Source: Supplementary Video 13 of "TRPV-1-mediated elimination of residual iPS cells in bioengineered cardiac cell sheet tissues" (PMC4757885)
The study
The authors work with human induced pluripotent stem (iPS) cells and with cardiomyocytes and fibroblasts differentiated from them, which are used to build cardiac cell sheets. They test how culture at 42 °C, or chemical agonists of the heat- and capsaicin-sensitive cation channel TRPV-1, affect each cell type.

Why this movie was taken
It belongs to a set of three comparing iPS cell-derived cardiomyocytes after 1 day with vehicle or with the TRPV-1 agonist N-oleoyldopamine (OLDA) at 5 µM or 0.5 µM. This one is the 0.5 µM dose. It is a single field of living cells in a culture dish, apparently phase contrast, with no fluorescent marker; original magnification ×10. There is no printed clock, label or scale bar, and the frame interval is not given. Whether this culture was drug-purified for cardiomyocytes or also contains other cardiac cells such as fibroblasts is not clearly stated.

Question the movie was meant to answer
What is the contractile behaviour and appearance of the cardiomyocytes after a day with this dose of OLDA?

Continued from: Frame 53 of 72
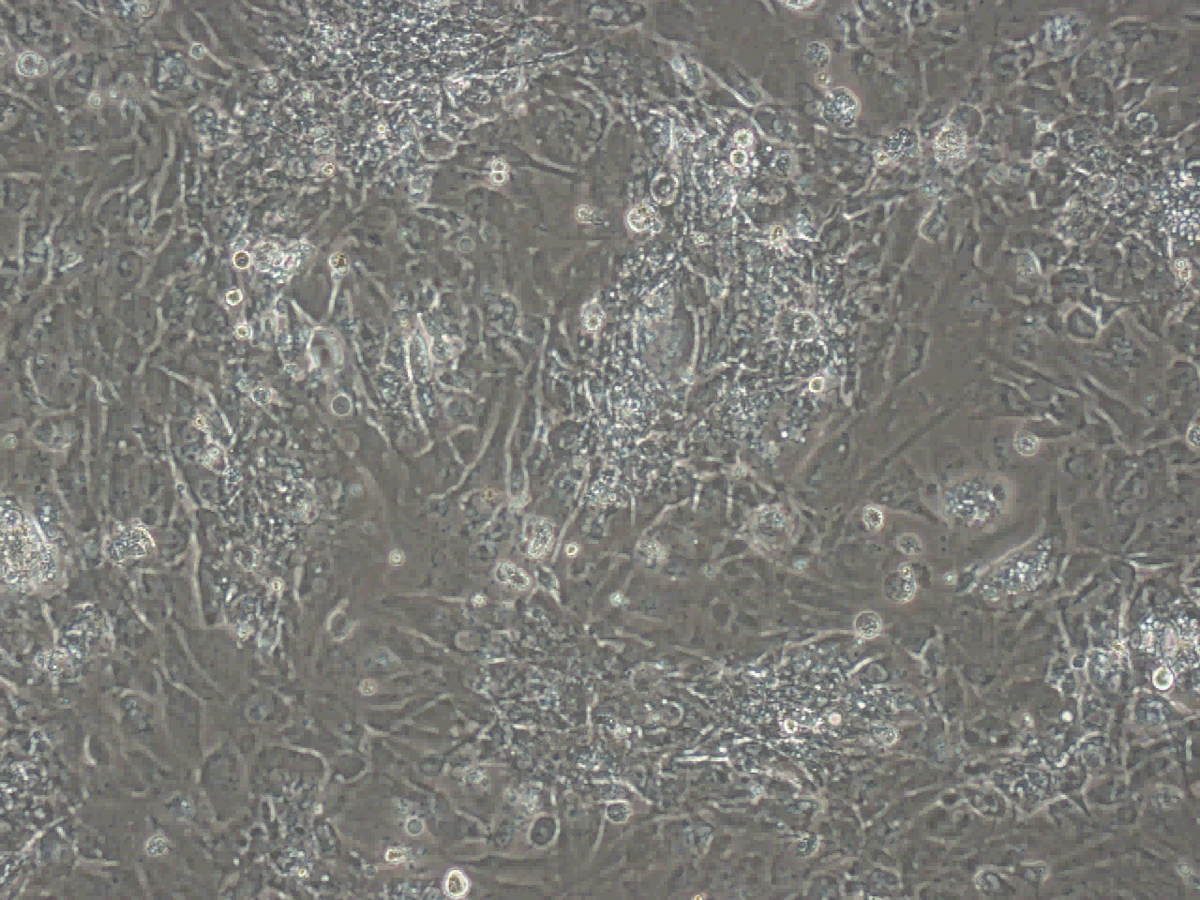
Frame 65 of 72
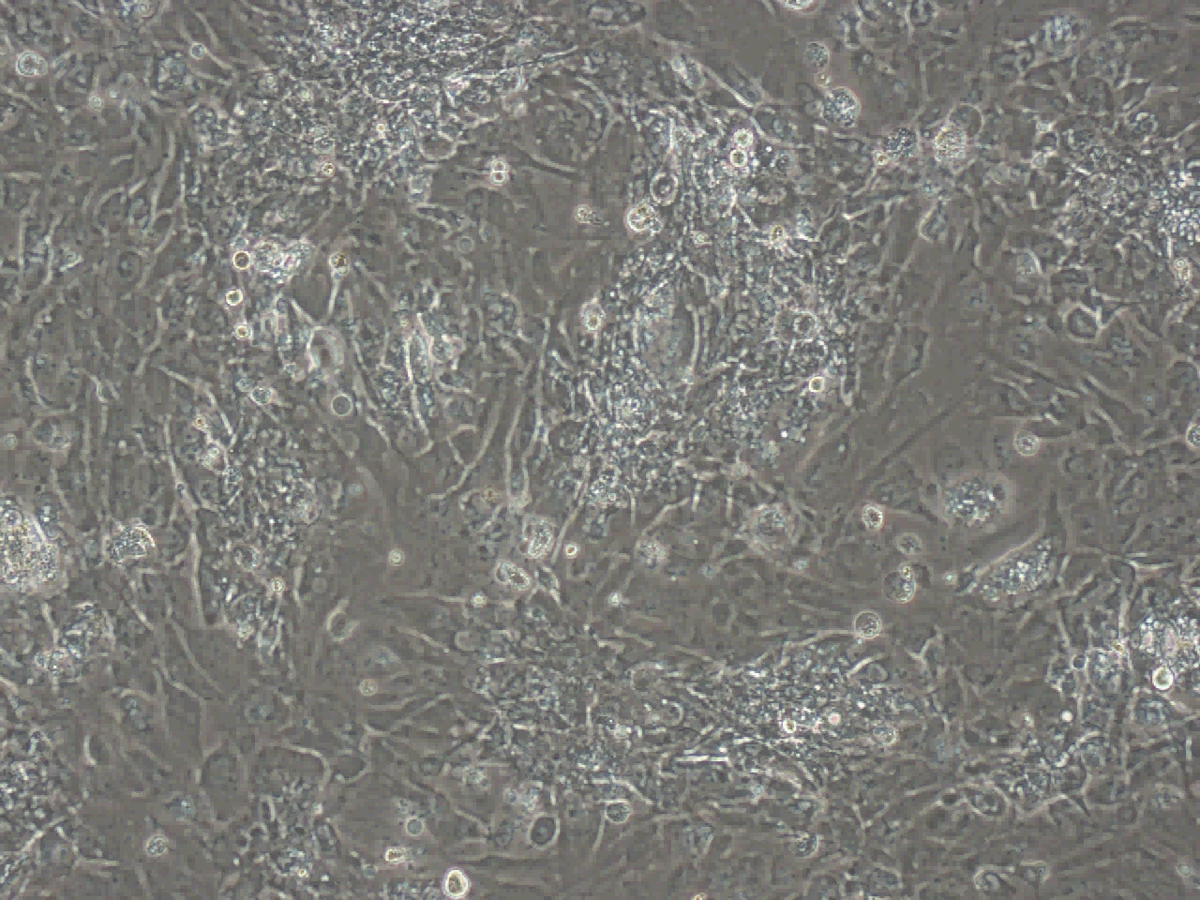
The cardiomyocytes contract four more times without a missed beat, and frame 65 catches them relaxing. The separate clusters are clearly not at the same point of the cycle. In frame 63 the left part of the lower patch has already shortened while the large upper-edge cluster is still extended. In frame 65 that part of the patch has fully lengthened, whereas the upper-edge cluster is only part of the way back. The lag has the same direction as in earlier beats, so the clusters remain locked to one rhythm with the upper one slightly late.

That locking is strong evidence of coupling or a shared driver; independent pacemakers would slide past each other over so many beats. Cells that keep relengthening between beats presumably still clear calcium, though calcium is not visible. No cluster stays shortened and no cell newly rounds up or detaches, so nothing suggests progressive calcium overload.

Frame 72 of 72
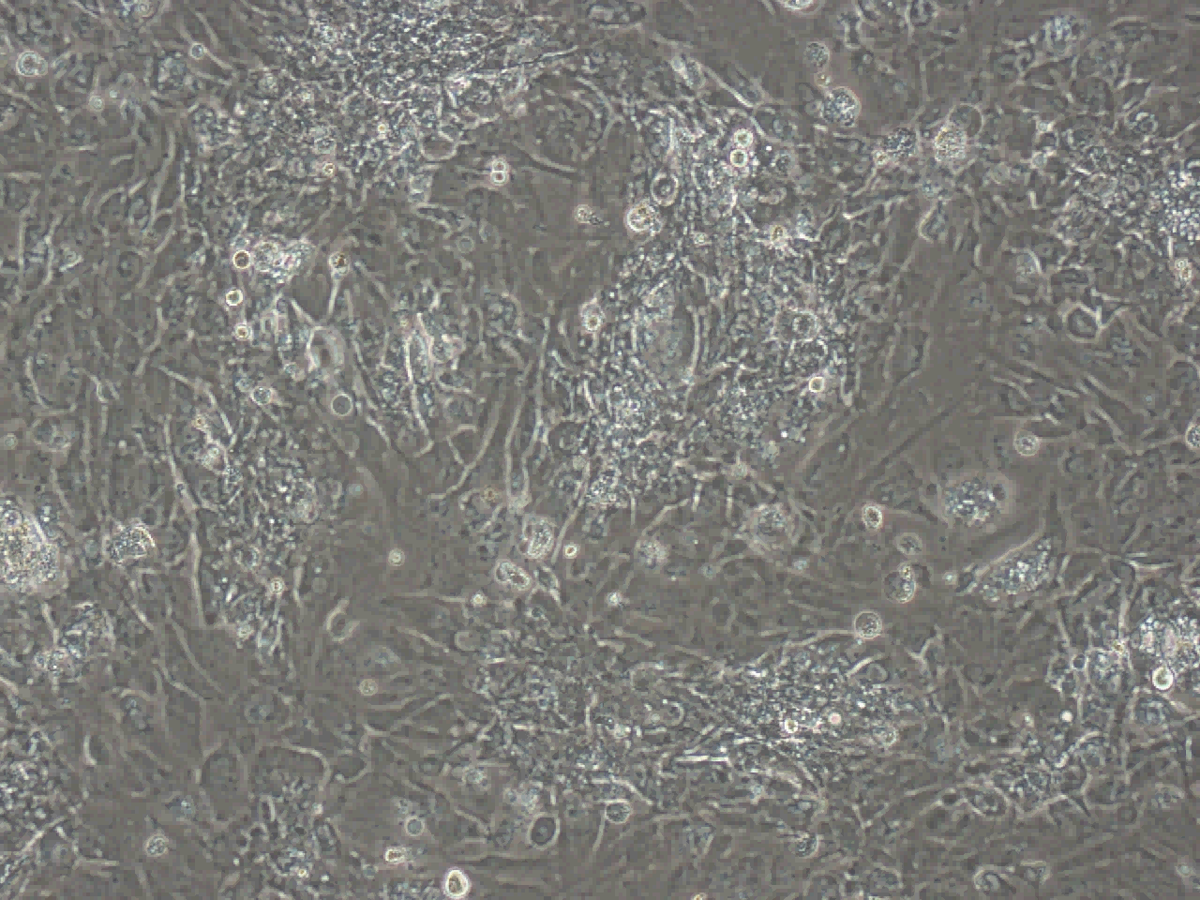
The cardiomyocytes end the recording as they began it, beating regularly, and frame 72 shows them relaxed after one more complete contraction. In frame 70 the lower patch, the central aggregate and the clusters at the upper and right edges are all drawn in. By frame 72 they have lengthened again, and the two small rounded cells on the lower patch are back close to their resting places.

Over the whole recording I count 23 contractions, about one every three frames, shared by all the clusters and with no clear pause. The flat tissue between them hardly moves throughout. The aggregates, strands and flat cells stay attached without lasting shortening, and no cell clearly rounds up or detaches, which argues against progressive calcium overload while the movie ran. Cardiomyocytes therefore still contract in a coordinated way after a day in 0.5 µM OLDA. The movie does not report whether TRPV-1 was activated, and without a frame interval it gives no rate in real time.

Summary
Cardiomyocytes depolarise, raise cytosolic calcium, shorten, then clear calcium and relax; gap junctions can spread the impulse. Here dense granular clusters, probably cardiomyocyte-rich, sit among strands and flat, unidentified cells. The clusters beat throughout. They shorten in frames 2 and 3, are back at rest in frame 4, and repeat this about every three frames, giving 23 contractions by frame 72. The lower granular patch, the central aggregate and the clusters at the upper and right edges of the field all take part, with a weaker twitch in a strip on the left. Each cluster draws in towards its own centre while its rim stretches, and then lengthens again. All keep the same period; the upper-edge cluster lags the lower patch by somewhat less than a tenth of a cycle. The flat tissue between clusters barely moves.

The attached layer kept its layout from frame 1 to 72, without sustained shortening or clear new rounding. Several rounded cells drifted slowly; the fastest, in the gap, moved by about its own width. This is steady drift, not beating. The real times are unknown.

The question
After a day in 0.5 µM OLDA, the cardiomyocytes still contract rhythmically and in coordination, and the layer looks attached and largely intact, with scattered rounded cells present from the start. Frames 1 to 4 show one full beat, and frames 38 to 41 another. In the vehicle movie the clusters also contract towards their centres, with larger movements but only about once every 18 frames. In the 5 µM movie they beat about once every 4.7 frames, also vigorously. Three further movies of cultures without OLDA, two at 37 °C and one at 42 °C, beat roughly once every 15 to 25 frames. If all were recorded at the same frame interval, which is not stated, both OLDA fields beat several times faster than the fields without OLDA. Each condition is one field, the faster rate does not follow dose, and about three frames per beat cannot exclude a still faster true rhythm. The safe answer is that this dose did not stop beating; a change in rate is possible, and survival cannot be counted here. Nothing shows TRPV-1 activation.

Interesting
First, the clusters share one rhythm across tissue that hardly moves. The impulse therefore probably crosses the flat areas, or reaches the clusters by another route, while stretching rims absorb the force. In other cultures, myofibroblasts relay activation between cardiomyocyte strands over distances up to about 300 µm, with a delay (PMC5081362). I am confident of the shared rhythm, not of the path. Fast calcium or voltage imaging, then troponin T, vimentin and connexin 43 staining of the same field, would show it.

Second, the faster beat per frame in both OLDA movies could mean quicker pacemaking. TRPV1 agonists raise cytosolic calcium in mouse embryonic stem cell-derived cardiomyocytes (PMC4514823), but OLDA also acts through the dopamine pathway (PMC3899008), and temperature, cell density or a different frame rate could explain it. I am unsure. Timed recordings of many fields, with and without a TRPV1 blocker, would test it.

Third, at least eleven rounded cells drift slowly the same way while the layer stays fixed, although one near the edge goes the other way. They are probably loosely attached and carried by medium flow; active migration is less likely. I am confident of the drift, not of their viability. A viability dye and a controlled medium flow would test this.

Fourth, compact, densely granular bodies lie alone in the flat area beside the central aggregate and do not beat with the clusters. They could be vacuolated, stressed cells or small non-contracting cell clusters. Troponin T, lipid and cell-death staining would tell.

